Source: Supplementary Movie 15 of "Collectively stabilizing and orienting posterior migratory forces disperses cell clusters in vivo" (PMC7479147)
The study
The authors use two-photon imaging of living Drosophila embryos to study how primordial germ cells (PGCs) leave their cluster and migrate, and what actomyosin contractility does in this.

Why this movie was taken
It belongs to an optogenetic test in PGCs at stage 11, when they are already separate and migrate in the mesoderm towards the anterior (right in the paper's figure). The full system pairs RhoGEF2-CRY2-mCherry with membrane-bound CIBN-pmGFP so that light can activate RhoA locally; controls carry CIBN-pmGFP only. From the movie order this is probably the control, but the available text does not confirm it. Grey signal is most likely CIBN-pmGFP, marking PGC membranes. One panel, a single Z slice. Imaging used 1010 nm light every 30 s; a region of about 5 by 10 µm at a PGC's leading edge was pulsed with 950 nm light. The printed clock runs from 0.0 to 4.0 min over 9 frames. Pulse time and scale are not known for this file.

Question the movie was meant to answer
How do the PGCs move and change shape over a recording in which the leading edge of a cell is illuminated?

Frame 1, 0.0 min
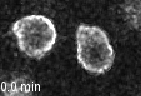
Two primordial germ cells (PGCs) sit apart in the mesoderm, each already free of the cluster and separated by unlabelled somatic tissue; two more labelled cells, probably also PGCs, lie blurred at the edges of the field. In earlier work, RhoA-driven actomyosin contracts most strongly at the rear of a PGC and retracts its tail. Drosophila PGCs need no large protrusion at the front: they stay roughly spherical with an intact cortex, and rear contraction draws cortical actin backward to drive the cell forward (PMC9473612). The full optogenetic system would test that polarity by recruiting RhoGEF2 to CIBN at the leading membrane, activating RhoA where contractility is normally lower. If this is the CIBN-pmGFP-only control, light has no RhoGEF2 to recruit, so the cell should keep migrating, and the movie tests whether illumination alone disturbs it.

The membrane marker, most likely CIBN-pmGFP, outlines both cells and also gives a weaker granular signal inside, probably on internal membranes. The posterior cell is nearly round, with a small bulge on its posterior flank that could be a tail remnant or a protrusion. The anterior cell is elongated and asymmetric. On its anterior flank a bright membrane arc lies just inside a fainter outer contour, possibly a bleb-like protrusion or a membrane fold, or simply a surface slanting through the slice. A darker central area is probably the nucleus. Shape alone does not establish direction of travel, and nothing yet shows whether the pulse has begun.

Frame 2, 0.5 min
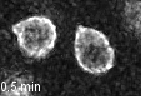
The anterior PGC remodels its surface within 30 s without clearly moving forward. Its blunt end narrows to a point at the posterior-lateral corner, while its anterior flank stays almost where it was. Cortical tension alone would round a free cell, so a taper suggests that the point is held: it could be a tail forming or a spot still attached to neighbouring tissue, though a retracting rear has not yet been seen.

On the anterior flank, the inner membrane arc is gone and the outer contour of the bulge now carries strong marker, with a notch at its upper edge and a bright patch lower down. That fits a small bulge whose membrane has filled out or a fold that has opened, but a slight shift of the cell through the single slice would look similar. The brighter rim reports membrane, not RhoA activity.

The posterior PGC stays round and in place, while its posterior bulge sharpens into a small point. Neither cell shows a contraction that could be assigned to the light pulse.

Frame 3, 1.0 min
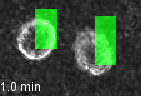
Both PGCs are now targeted on their anterior flanks: a marked rectangle over each presumably shows the 950 nm region, so the experimenters apparently took these flanks as the leading edges. If RhoGEF2-CRY2 were present, light would recruit it to CIBN; in fly embryos this takes no more than about 30 s (PMC6006163), and in cultured cells a similar tool raises traction for roughly a minute before it levels off (PMC5309899). In a CIBN-only cell, that link is missing.

The posterior PGC appears almost circular and slightly smaller, its posterior point is missing, and its outline sits about a tenth of a cell width to one side. Retraction of a small tail under cortical tension is possible, but the labelled cells at the edges of the field fade in the same image and the background rises, so a different focal plane or image setting is the safer explanation.

The anterior PGC likewise loses its sharp posterior-lateral point, and its membrane marker turns weak and diffuse, even outside the target. This argues against local bleaching or contraction. The rectangles dim the signal beneath them, so the exact position of either front cannot be judged here, and no recoil can be read from this image.

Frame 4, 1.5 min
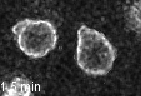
Neither PGC contracts or recoils at its targeted anterior flank in the first image after the marked pulse. The posterior PGC's anterior edge lies where it was before the pulse, and the anterior PGC keeps a full, convex flank with a slight outward bulge. That fits CIBN without RhoGEF2, though 30 s may be too early for a response to show.

The posterior PGC shows a rounded bulge on its posterior flank, with a membrane arc still running beneath it. This could be a bleb-like protrusion, a folded tail, or part of the cell overlapping in the slice. The bulge lies where a bulge or point sat before the pulse, so it probably left the slice for one image rather than retracting and reforming, and it is probably not a light response.

The anterior PGC's membrane is crisp again and its posterior-lateral point is back, while neighbouring labelled cells reappear. This supports a change of imaging plane in the previous image: both cells' posterior points had left the slice rather than retracted.

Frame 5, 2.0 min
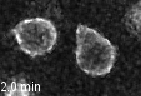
The posterior PGC absorbs its posterior bulge into a smooth, slightly oval body. The membrane arc beneath the bulge is gone, and the outline now runs around the former bulge, leaving only a tiny point. A membrane marker should not label the bare cortex left behind under a bleb, so the arc is better explained by a fold or overlapping part of the cell, which has now opened out or left the slice; this weakens the earlier bleb reading.

One minute after the marked pulse, neither targeted front pulls back. The posterior PGC's anterior edge stays put, and the anterior PGC keeps its convex flank while its posterior-lateral point becomes blunter. Both membranes look broader and softer, so some of this could still be focus. This does not yet separate the genotypes: in the paper's companion movie of the same design (Supplementary Movie 14), where a targeted PGC later withdraws, its front has also barely moved one minute after its marked pulse. Neither cell here has advanced either, so continued migration is not yet shown.

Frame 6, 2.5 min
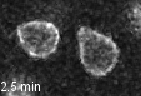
Both PGCs shift anteriorly for the first time, by a little under a tenth of a cell width, with front and rear moving together. Because the two cells move by almost the same amount in one interval, tissue drift is as likely as migration. The neighbouring labelled cells are too blurred to serve as a fixed reference, so it remains open whether the gain will last.

The posterior PGC also changes shape: its posterior flank flattens and slants, leaving an angular posterior-lateral corner, while its anterior flank stays rounded. The tiny posterior point is gone, with only a faint trace of signal behind the cell. This fits tension drawing in the rear, possibly leaving a fine membrane strand, but a slice change could also do it. The anterior PGC keeps its tapered posterior corner and full anterior flank.

About 1.5 min after the marked pulse, neither targeted front has pulled back; both have moved the other way. That fits CIBN without RhoGEF2, but in the companion movie the targeted front is only beginning to yield at this delay, so the evidence is still weak.

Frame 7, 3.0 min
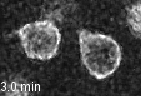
Both PGCs keep the anterior gain of the last interval and add a little more, but they also slide sideways in the same direction. Part of that movement is therefore probably shared tissue drift rather than migration. Within the posterior PGC, the rear corner advances slightly more than the front, and a faint strand of membrane marker trails behind it. The strand's outer end lies close to where the cell's small posterior point had been, which fits a tail being drawn in while its tip stays tethered.

Focus has changed too: a neighbouring labelled cell is larger in the slice, and a diffuse labelled signal beside the posterior PGC, barely detectable before, has become clear. It is probably part of another PGC coming into the slice.

The anterior PGC keeps its tapered posterior-lateral corner and a broad, smoothly rounded front, now crisply outlined. A ring-like patch lies just inside that front, but it is no stronger than other rings in the granular interior signal, so it cannot be called a vesicle or an infolding.

About 2 min after the marked pulse, neither front has retracted, so light alone has not visibly triggered contraction there.

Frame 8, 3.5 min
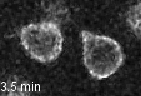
Both PGCs gain a little more anterior ground, by about a twentieth of a cell width, without either front falling back. Shared drift alone now explains this less well: the posterior PGC also slides sideways slightly more than the anterior one, and the near edge of the labelled cell ahead stays roughly in place, although that cell is blurred. Slow migration is therefore more plausible, but not proven.

The posterior PGC loses its boxy outline and rounds up as its posterior corner softens. The faint membrane strand behind it stays put, and the link to the cell body is now barely visible. The strand could be a stretched tether, a shed piece of membrane, or a process leaving the slice. The diffuse labelled signal beside the cell persists.

The anterior PGC keeps a sharp rear corner, probably a tail under tension or still attached.

About 2.5 min after the marked pulse, neither front has retracted. In the companion movie the targeted front has withdrawn by a large fraction of the cell's width by this delay, so the contrast now clearly fits CIBN alone.

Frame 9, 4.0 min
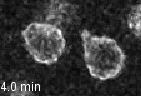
The posterior PGC advances by a little under a tenth of a cell width, front and rear together, while the anterior PGC's tail tip stays put, so the gap between them narrows slightly. Uniform tissue drift cannot produce that, which strengthens the case for slow migration, although shape change within one slice still contributes. The posterior PGC's front is now uneven, with a small bulge beside a notch and a bright membrane patch. This is probably a small protrusion or fold. The strand behind it has faded, leaving a tiny point on its rear. The diffuse labelled signal on its flank is now at its strongest, probably another PGC entering the slice.

The anterior PGC's rear corner narrows into a distinct, blunt-tipped tail as its body edges forward and sideways. This fits a tail held by adhesion while the body moves on, and cortical tension would later draw it in.

About 3 min after the marked pulse, neither front has retracted. In the companion movie of the same design, presumably the full RhoGEF2 system, the targeted front has by this delay withdrawn by more than a third of the cell's original length. The recording therefore ends as expected for CIBN alone: the cells keep remodelling and probably advance, without visible light-triggered contraction.

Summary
In earlier work, migrating PGCs stay rounded, and RhoA-driven contraction at the rear retracts the tail and draws cortical actin backward, propelling the cell (PMC9473612). The full optogenetic system would force RhoA activity at the front by drawing RhoGEF2 to membrane CIBN. This movie is probably the CIBN-only control. From 0.0 to 2.0 min, two separate PGCs remodel their outlines but gain almost no ground. Rectangles at 1.0 min mark both anterior flanks as the illuminated regions; in that image alone both cells lose their posterior points and the neighbouring cells fade, a focus or imaging change rather than retraction. Neither front recoils afterward. From 2.0 to 4.0 min, both cells shift anteriorly by about a fifth of a cell width in total, roughly 2 µm if the rectangles have the stated size, and also sideways, so shared tissue drift contributes. The posterior PGC goes from oval to angular at 2.5 to 3.0 min, trails a faint membrane strand, then rounds up with an uneven front. The anterior PGC keeps a rounded front, and its rear corner draws out into a blunt tail by 4.0 min, as expected if adhesion holds the rear while cortical tension has yet to retract it.

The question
The movie answers the question partly. After illumination at 1.0 min, the PGCs change shape moderately and probably advance slowly, with no visible contraction or retraction of the targeted fronts. The 1.5 and 2.0 min frames show the fronts holding their position; 2.5 to 4.0 min show them moving anteriorly. The near edge of the labelled cell ahead stays roughly in place, and the anterior PGC's tail lags behind its body, which supports migration, but drift is not excluded. The companion Supplementary Movie 14, presumably the full system, has the same timing: its targeted front barely moves for a minute, then withdraws by more than a third of the cell's original length by 3 min after the mark. The lack of any such reversal here therefore fits CIBN without RhoGEF2, as in cultured cells where light on CIBN alone did not change traction (PMC5309899), but cannot establish the genotype. Two cells, one slice, a 1 min baseline and no RhoA or myosin reporter limit the conclusion.

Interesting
First, the anterior PGC's posterior-lateral corner persists and becomes a tail by 4.0 min. It may be a lasting adhesion to a neighbour. I am moderately sure the tail is real, but unsure it is attached. Imaging E-cadherin and myosin II in 3D, then cutting the tail with a laser, would test this.

Second, a faint membrane strand lies behind the posterior PGC, traceable from 2.5 min, clearest at 3.0 min and faded by 4.0 min. Its outer end stays near where the cell's posterior point had been while the body moves away, as a stretched tether would, but shed membrane is possible; confidence is low. Z-stacks at shorter intervals would show whether it detaches, is drawn in or leaves the slice.

Third, a diffuse labelled signal beside the posterior PGC, faint until 2.5 min, becomes clear at 3.0 min and is strongest at 4.0 min. It is probably another PGC coming into the slice, by its own migration or by tissue drift; confidence is moderate that it is a labelled cell and low about the cause. A Z-stack with a somatic membrane marker would show which cell moves and whether the two PGCs touch.

